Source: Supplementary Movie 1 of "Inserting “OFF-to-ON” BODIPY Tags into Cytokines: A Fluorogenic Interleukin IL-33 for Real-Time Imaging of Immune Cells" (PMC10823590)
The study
The authors attach small BODIPY dyes to one chosen position of the cytokine interleukin-33 (IL-33), and test whether the labelled proteins can be used to follow IL-33 and its cell-surface receptor ST2 in live cells.

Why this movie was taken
It is a time course of live HEK-Blue reporter cells (human embryonic kidney line) transfected to express ST2, given IL-33(6), which is IL-33 carrying a dimethyl BODIPY dye at position 143. This dye was chosen to be dim in water and brighter in hydrophobic surroundings, so that imaging could be tried without washing. No ST2 blocker is mentioned for this movie. Green is IL-33(6) (excited at 488 nm); red is DRAQ5, a nuclear counterstain (excited at 561 nm). Single-panel fluorescence confocal time-lapse, 350 frames; frame interval and total duration are not given, and no clock or scale bar is visible in the frames seen.

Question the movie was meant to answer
Does the green signal in and around the ST2-expressing cells change over time after IL-33(6) is given, and if so, when and where relative to the nuclei?

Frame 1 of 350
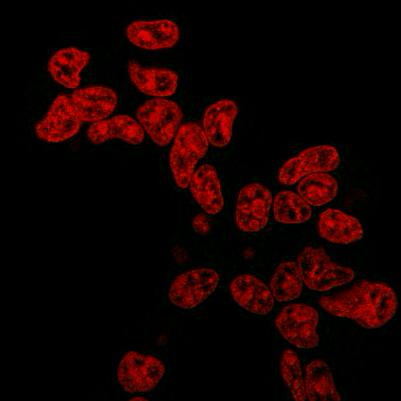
These HEK-Blue reporter cells carry the IL-33 receptor ST2 on their plasma membrane. In other work, IL-33 binding to ST2 draws in the co-receptor IL-1RAcP, their paired cytoplasmic domains recruit MyD88, and NF-κB and AP-1 are activated; receptor and ligand can then be internalised. The experiment asks whether IL-33(6) can report the early part of this sequence. Its BODIPY should stay dim in water and brighten when position 143 enters a hydrophobic setting, such as a protein interface or membrane, so a rising signal could mean binding, but also nonspecific membrane association or uptake.

At this moment the cells show almost no IL-33(6) signal: only faint, noise-level specks lie around the nuclei, with no continuous membrane outline and no bright puncta. Either the ligand has not yet arrived or bound, or its dye is still quenched in the medium; the frame cannot separate these. DRAQ5 marks DNA in about two dozen oval to indented nuclei in loose clusters. Their chromatin is textured, with a denser rim and DNA-poor pockets that probably include nucleoli. Most look like intact interphase nuclei, with no obvious mitotic figures. The few small, faint bodies are probably nuclei grazed by the optical section, or nuclear fragments. The unlabelled gaps between nuclei hold the cytoplasm and membranes where ligand should first appear.

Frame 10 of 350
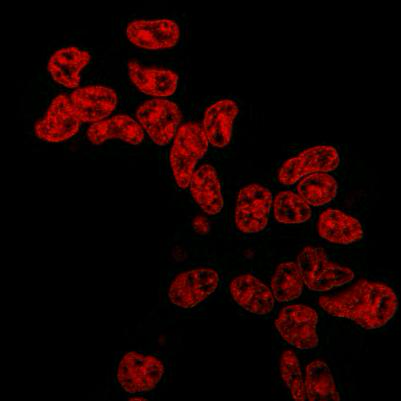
The cells still show no detectable IL-33(6) response: the sparse specks around the nuclei stay at noise level, with no membrane outline or puncta building up. Ligand may not yet have reached the ST2-bearing surfaces, or too few molecules may have bound for the dye's brightening to show. This stretch therefore serves as a baseline for any later rise.

The nuclei hold their positions and outlines, so the cells are not visibly rounding, migrating or dividing. Within several nuclei, the DRAQ5-stained chromatin and DNA-poor pockets shift slightly. The clearest change is in the irregular nucleus of the lower right cluster, where a dark cleft between its lobes becomes progressively better defined. This is probably a deep fold of the nuclear envelope, or a boundary between two overlapping nuclei, coming into the optical section as the nucleus turns or focus drifts slightly. Nothing ties it to IL-33 signalling.

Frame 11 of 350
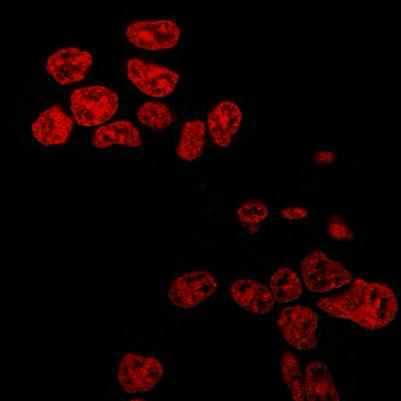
The optical section, rather than the cells, has most likely shifted while this one frame was being scanned. In a single frame step, two nuclei in the middle of the field disappear and their neighbours shrink to small caps or slivers, while several upper nuclei show broader or differently shaped profiles and the lowest ones barely change. The reduced profiles have blurred chromatin with few DNA-poor pockets, as expected near the top or bottom of a nucleus. Apoptotic condensation would leave compact, bright DNA and should not affect so many cells at once.

The mismatch grows through the upper half of the field, is greatest across the middle, where almost no DNA remains in a whole horizontal band, and fades to almost nothing in the lowest quarter. A brief vertical jolt during line-by-line scanning would produce such a band; lifting of single, weakly attached HEK cells would not be expected to follow it. Ligand being pipetted in could cause a jolt, although no addition is marked. The lobed nucleus has also lost its cleft, favouring the earlier sectioning explanation.

IL-33(6) remains at noise level, with no membrane outline or puncta, so ST2 engagement is still undetected. Signal in this frame samples different cell levels from the frames before it.

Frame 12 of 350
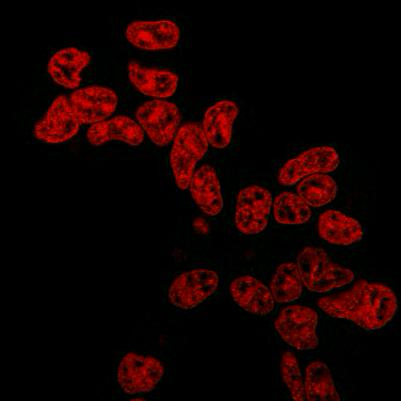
The cells are intact and still attached, and the apparent loss of nuclei was only a brief change in which level of the cells was imaged. Within one frame step the slivers in the middle of the field become full oval nuclei again, the missing ones reappear with normal chromatin rims and DNA-poor pockets, and the fold in the irregular nucleus of the lower right cluster returns. Death, division or migration could not reverse so completely and so quickly.

The lowest nuclei hardly changed in either step, so the disturbance had probably settled before the lower rows were read, as expected for a short vertical jolt during a line-by-line scan. Ligand addition could have caused it, but this is a guess.

IL-33(6) still shows no membrane outline or puncta around the nuclei, so binding to ST2 remains undetected, and the cells again provide a baseline comparable with the earliest frames.

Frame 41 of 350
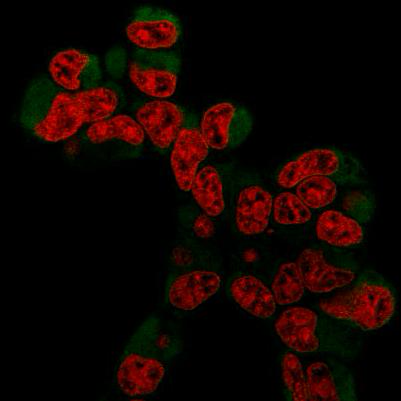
The cells have begun to gain IL-33(6) fluorescence, the first rise above baseline. It is absent up to about frame 21, just measurable by frame 23, faintly visible by frame 27, then climbs steadily in cells across the clusters while the surrounding medium stays dark. That contrast fits a dye brightening in hydrophobic cellular surroundings, though accumulation would add to it.

The signal fills the cytoplasm beside the nuclei diffusely, strongest in the upper cluster, with no clear membrane rim or puncta. Cells on the outer edges, including the lone lower-left cell and the right margin, also run ahead of those packed in the middle, so access to medium may set part of the order. Binding to surface ST2 should first outline cells, and endocytosis usually gives spots, so this pattern alone does not show receptor engagement. Dye associated with internal membranes, unresolved small vesicles, or nonspecific uptake remain possible. Nuclear interiors show no obvious gain, but strong DRAQ5 could mask a weak one.

Faint DNA bodies enlarge and some neighbouring nuclei merge in profile, so the section has probably drifted slightly. Drift cannot explain the rise, which continues after frame 31 while nuclear profiles hold nearly steady.

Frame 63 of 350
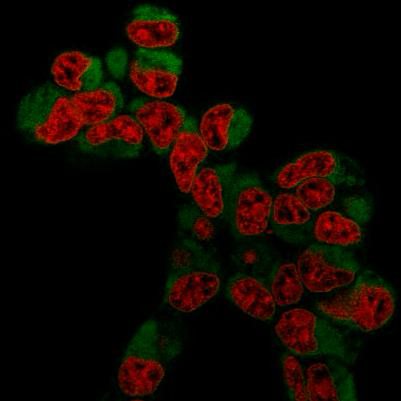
The cells keep accumulating or brightening IL-33(6), and the response is now shared by nearly all of them. Cytoplasm that was barely visible among the middle and lower-right nuclei is now clearly labelled, while the first responders in the upper cluster continue to brighten. The rise is gradual, with no plateau yet, and the medium stays dark.

The signal still fills the cytoplasm, now slightly mottled with darker patches, and leaves no distinct surface rim or bright puncta. Dye associated with internal membranes such as the ER would fit, as would many unresolved vesicles. Such widespread, diffuse filling also keeps nonspecific uptake, or dye separated from the protein, in play. The uneven brightness could reflect ST2 level, ligand access or cell thickness.

Several faint DNA profiles shrink or fade, including one at the right edge that gives way to labelled cytoplasm, so slight section drift probably adds to the gain there. It cannot explain brightening beside stable nuclei elsewhere.

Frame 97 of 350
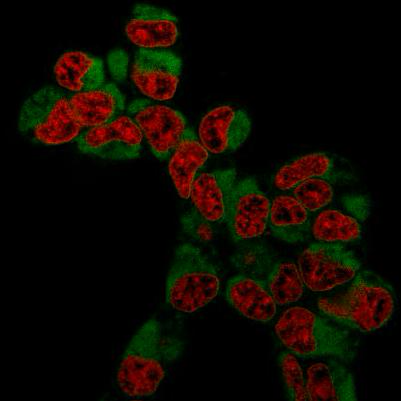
The cells' IL-33(6) responses are now going separate ways: late responders are still gaining while the earliest have passed their maximum. Label in the uppermost cell and in the outer left cell of the upper cluster peaked near frames 65 to 70 and has since slipped by roughly a tenth; the next brightest cells peaked near frames 85 to 90. Cytoplasm among the central nuclei meanwhile brightens by about half, and the medium stays dark. A peak followed by a fall would fit dye leaving or being lost from cells faster than it now arrives, bleaching, or a slight change in section level. DRAQ5 also dims in most nuclei, so the loss cannot be assigned to IL-33(6) handling alone.

The signal stays cytoplasmic and finely mottled, with no surface rim or accumulating puncta. Persistent diffuse filling still fits internal membranes or nonspecific dye uptake better than ligand held at surface ST2, and nuclear interiors show no clear gain.

Several central nuclei slide slightly downward and those at the right edge move inward, while most lower nuclei stay put, so the cells are probably shifting gently within the clusters. The small DNA caps in the middle shrink or vanish as labelled cytoplasm replaces them, so a changing section level probably exaggerates the gain there, but cytoplasm beside persistent nuclei brightens too.

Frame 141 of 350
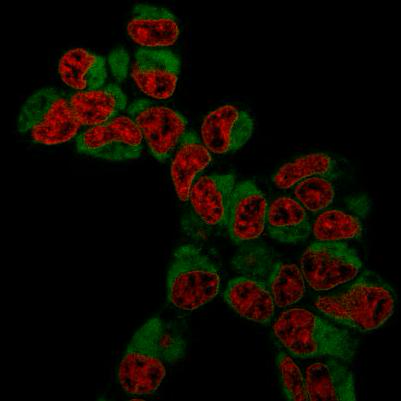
The cells' average IL-33(6) fluorescence has passed a shallow maximum, near frame 105, that hides opposite changes in different cells. The bright upper cells are losing signal, by roughly 10 to 20% over this stretch, while cytoplasm beside several central and lower nuclei still brightens slightly, so the gap is closing from both sides. A fall in the early cells would fit dye release, degradation of ligand or bleaching outpacing fresh entry; DRAQ5 dims too, so bleaching or a changing section level could contribute. Simple saturation of ST2 would predict a steady level, and there is still no surface rim to support it.

Within the cytoplasm the signal stays mottled, with dark patches that probably mark organelles excluding the dye, and no puncta accumulate. A thin line of signal also follows many nuclear edges. The nuclear envelope is continuous with the ER, so this is compatible with ER-like membrane labelling, although thin cytoplasm overlapping DNA at the edge could look the same.

The cells shift only slightly. Central DNA caps shrink while one beside the lower-left cell enlarges, so cells are moving unevenly through the optical section. A small labelled patch at the right margin dims by about a third as well, and such local losses should be read cautiously.

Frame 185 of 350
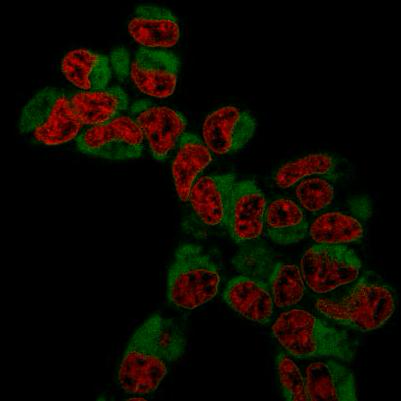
The cells do not share one plateau: IL-33(6) holds nearly level in the central and lower cells but keeps falling in the brightest upper ones, which lose roughly another tenth. In the steady cells, uptake and loss now seem roughly balanced, or the available hydrophobic sites are filled. In the upper cells, loss exceeds supply, through dye release, ligand breakdown, bleaching or a slight change in level. DRAQ5 dims throughout, so some bleaching is plausible, but uniform bleaching alone would not spare the lower cells unless fresh dye replaced what they lost.

This phase does not bring the redistribution expected of ligand being sorted after endocytosis. The signal stays diffuse and finely mottled in the cytoplasm, without bright puncta, a surface rim or a clear nuclear gain. This still fits dye spread through internal membranes, but cannot show whether it remains attached to IL-33 or involves ST2.

The cells remain intact and move only slightly. The left nuclei of the upper cluster shift inward, one right-edge nucleus broadens, and the large nucleus below it becomes more indented where labelled cytoplasm presses against it. These are probably small changes in cell position, nuclear shape or section level, not a signalling response.

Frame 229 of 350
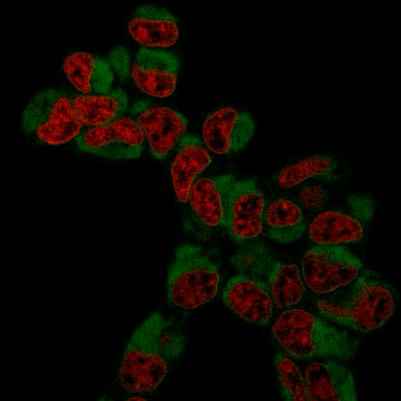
The cells are now losing IL-33(6) fluorescence slowly on average, rather than holding a level. The upper and central cells fade by about 5 to 10% over this stretch, while the left and lower cells barely change. What remains is still diffuse and finely mottled, with no surface rim, accumulating puncta or clear nuclear gain. Slow loss or bleaching only partly offset by fresh entry would fit; nothing here adds evidence for ST2-driven sorting.

The main structural change is in one round nucleus of the right-hand group, which gradually shrinks, dims and loses its sharp chromatin rim while its neighbours keep theirs. It is probably sliding out of the optical section as its cell shifts in height; apoptotic condensation would be expected to leave compact, bright DNA. Little IL-33(6) appears where the nucleus recedes, so only thin cytoplasm may lie at this level, or that cell may hold little dye.

The elongated lobe of the large lower-right nucleus also narrows, and the upper-left nuclei creep inward. Such uneven changes point to small cell movements rather than a focus shift across the whole field.

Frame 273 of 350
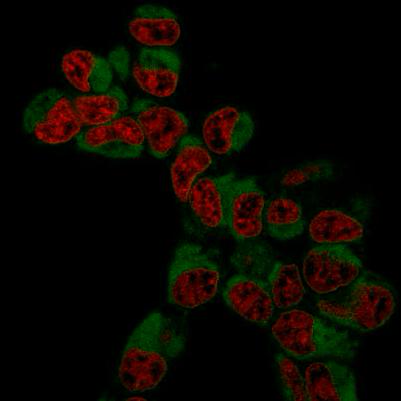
The cells continue their slow loss of IL-33(6): the upper cells fade by a further 5 to 10%, and the lower ones by only a few per cent. The label stays diffuse and mottled, with no surface rim, accumulating puncta or clear nuclear gain. So gradual a decline, without redistribution, suits slow dye loss or bleaching, and offers no new evidence for ST2-driven uptake.

The outer edge of the right-hand group is leaving the optical section. The receding round nucleus is gone by about frame 244, the elongated nucleus above it breaks into a faint, narrow profile by frame 251 and then thins only slightly, and the patch of labelled cytoplasm nearby falls to about half over the interval. DNA and IL-33(6) fading together, while nearby cells keep most of both, points to neighbouring cells shifting in height or changing shape, rather than selective dye loss. Apoptosis is not excluded, but no compact, bright DNA appears.

The large indented nucleus just below fills part of its notch where cytoplasm had overlapped it, probably another small change in nuclear shape or level.

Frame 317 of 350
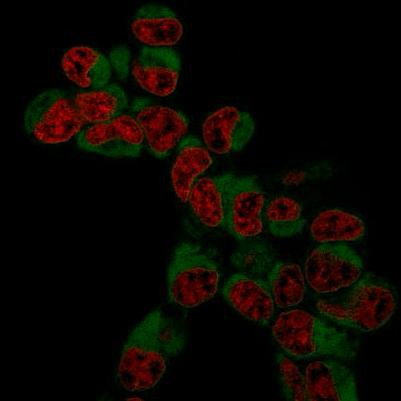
The cells' slow loss of IL-33(6) is easing but has not quite stopped: most cytoplasm fades by a few per cent, up to nearly a tenth in parts of the upper cluster. The label remains diffuse and mottled, with no surface rim, growing puncta or nuclear gain, so retention in internal membranes remains plausible, but neither attachment to IL-33 nor dependence on ST2 can be judged.

What changes more is the arrangement of nucleus and cytoplasm in single cells. In the upper-left cell, the nucleus gradually broadens over its labelled cytoplasm, and its lower end becomes a hook around it. The nucleus is probably rotating or being reshaped against a crowded organelle region, though a small change in section level could look similar. The label there is partly replaced by nucleus, so its smaller area need not mean dye loss.

At the right-hand edge, the faint elongated nucleus has nearly lost its outer part by frame 280 and fully by frame 295, and the labelled cytoplasm beside it dims too, extending the earlier withdrawal from the section. No compact, bright DNA suggests apoptosis.

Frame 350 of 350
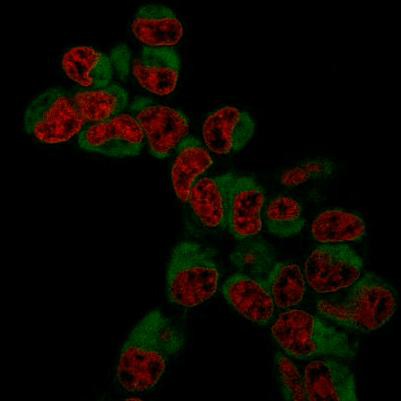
The cells end the movie with their IL-33(6) level nearly steady, changing by no more than about 5% over this last stretch, and still with no surface rim, growing puncta or clear nuclear gain.

Two small changes support the earlier sectioning explanation. The faint elongated nucleus at the outer edge of the right-hand group regains its lost outer part: a trace of DRAQ5 appears there by about frame 323 and strengthens into a second small lobe by about frame 339, beside dim labelled cytoplasm. The small DNA cap in a central labelled cell strengthens over the same frames. A nucleus breaking down would not be expected to recover this way, so these cells are probably settling back into the imaged level, or their nuclei are changing shape.

Over the whole movie, these cells went from no detectable signal to diffuse cytoplasmic labelling that peaked and then partly faded: the bright upper cells lost about a third to a half from their maxima, most steady central and lower cells about 10 to 20%. Most of the label therefore stays with cell interiors, probably including internal membranes. DRAQ5 dimmed too, so bleaching or slight level changes may explain part of the loss. Whether labelling required ST2, or intact IL-33, would need blocked or ST2-negative cells and a free-dye control.

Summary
HEK-Blue cells display ST2, which in other work binds IL-33 with IL-1RAcP, signals through MyD88, and can be degraded after IL-33 exposure [PMC6131616]. IL-33(6) should brighten when its BODIPY dye enters a hydrophobic setting, whether a receptor interface or a membrane. The cells showed no detectable IL-33(6) signal until about frame 22. A jolt of the imaged level during the scan of frame 11, reversed by frame 12, may mark ligand addition, but that is a guess. Signal was just measurable by frame 23 and clear by frame 41, strongest in the upper cluster and early in other exposed edge cells. Nearly all cells were labelled by frame 63. The average peaked near frame 105, but not all together: most upper cells peaked between about frames 65 and 90, most central and lower cells between about 120 and 210. Signal then fell slowly, by about a third to a half in the bright upper cells and 10 to 20% in most central and lower ones, and nearly levelled by the end. It filled the cytoplasm diffusely while the medium stayed dark. No surface rim or growing puncta appeared. Most nuclei stayed in view, with small shifts in position or shape; a few at the right edge left the section, and no cell visibly divided or died.

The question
Yes, the signal changes: absent at frames 1 and 12, it emerges from about frame 23, rises fastest between about frames 30 and 60, peaks near frame 105 on average, and declines slowly to frame 350, when about three quarters of the maximum remains. It appears in cytoplasm beside the nuclei, including nuclear notches and edges. Nuclear interiors show no clear gain, although DRAQ5 could mask a weak one. The movie answers when and where clearly in relative terms, but only partly overall: the frame interval and moment of addition are unknown, and DRAQ5 dims too, so bleaching or slight level changes may contribute to the late fall. It supports no-wash imaging, since cells stand out against dark medium. It does not show ST2 binding or receptor-driven uptake. A companion movie shows no such cytoplasmic rise over 258 frames, and its DRAQ5 stays steady, but its treatment is not stated in the legend available, so it cannot be used as a named control.

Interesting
1. Cells gained diffuse cytoplasmic signal without a visible surface-rim or punctate stage. This could mean dye entering internal membranes, perhaps after separating from IL-33, or vesicles too small to resolve. Lipophilicity probably affects nonspecific uptake of small steroid-BODIPY conjugates [PMC9963437], though IL-33(6) is a much larger protein. I am confident of the pattern, not the cause. Free dye, ST2-negative cells, ER and endosome markers, cooling or endocytosis inhibitors, and gel analysis of cell-associated dye would test it.

2. Most upper-cluster cells brightened first and then lost most; the lone lower-left cell and right margin also brightened early, ahead of cells packed in the middle, but the lower-left cell kept its signal. Ligand access could set the order of arrival, and ST2 level, membrane content, dye release or section level the loss. The differences are clear, their causes are not. Tagged ST2 measured in each cell, uniform perfusion, three-dimensional stacks and a bleaching control would separate these.

3. Labelled cytoplasm often sits to one side of the nucleus, and some nuclei indent around it; the upper-left nucleus already has a notch before label appears, and is hooked around its label by frame 317. A crowded Golgi or centrosome region may press on the nucleus. This is tentative, since section level could mimic it. Three-dimensional stacks with Golgi, centrosome and lamin markers would test it.

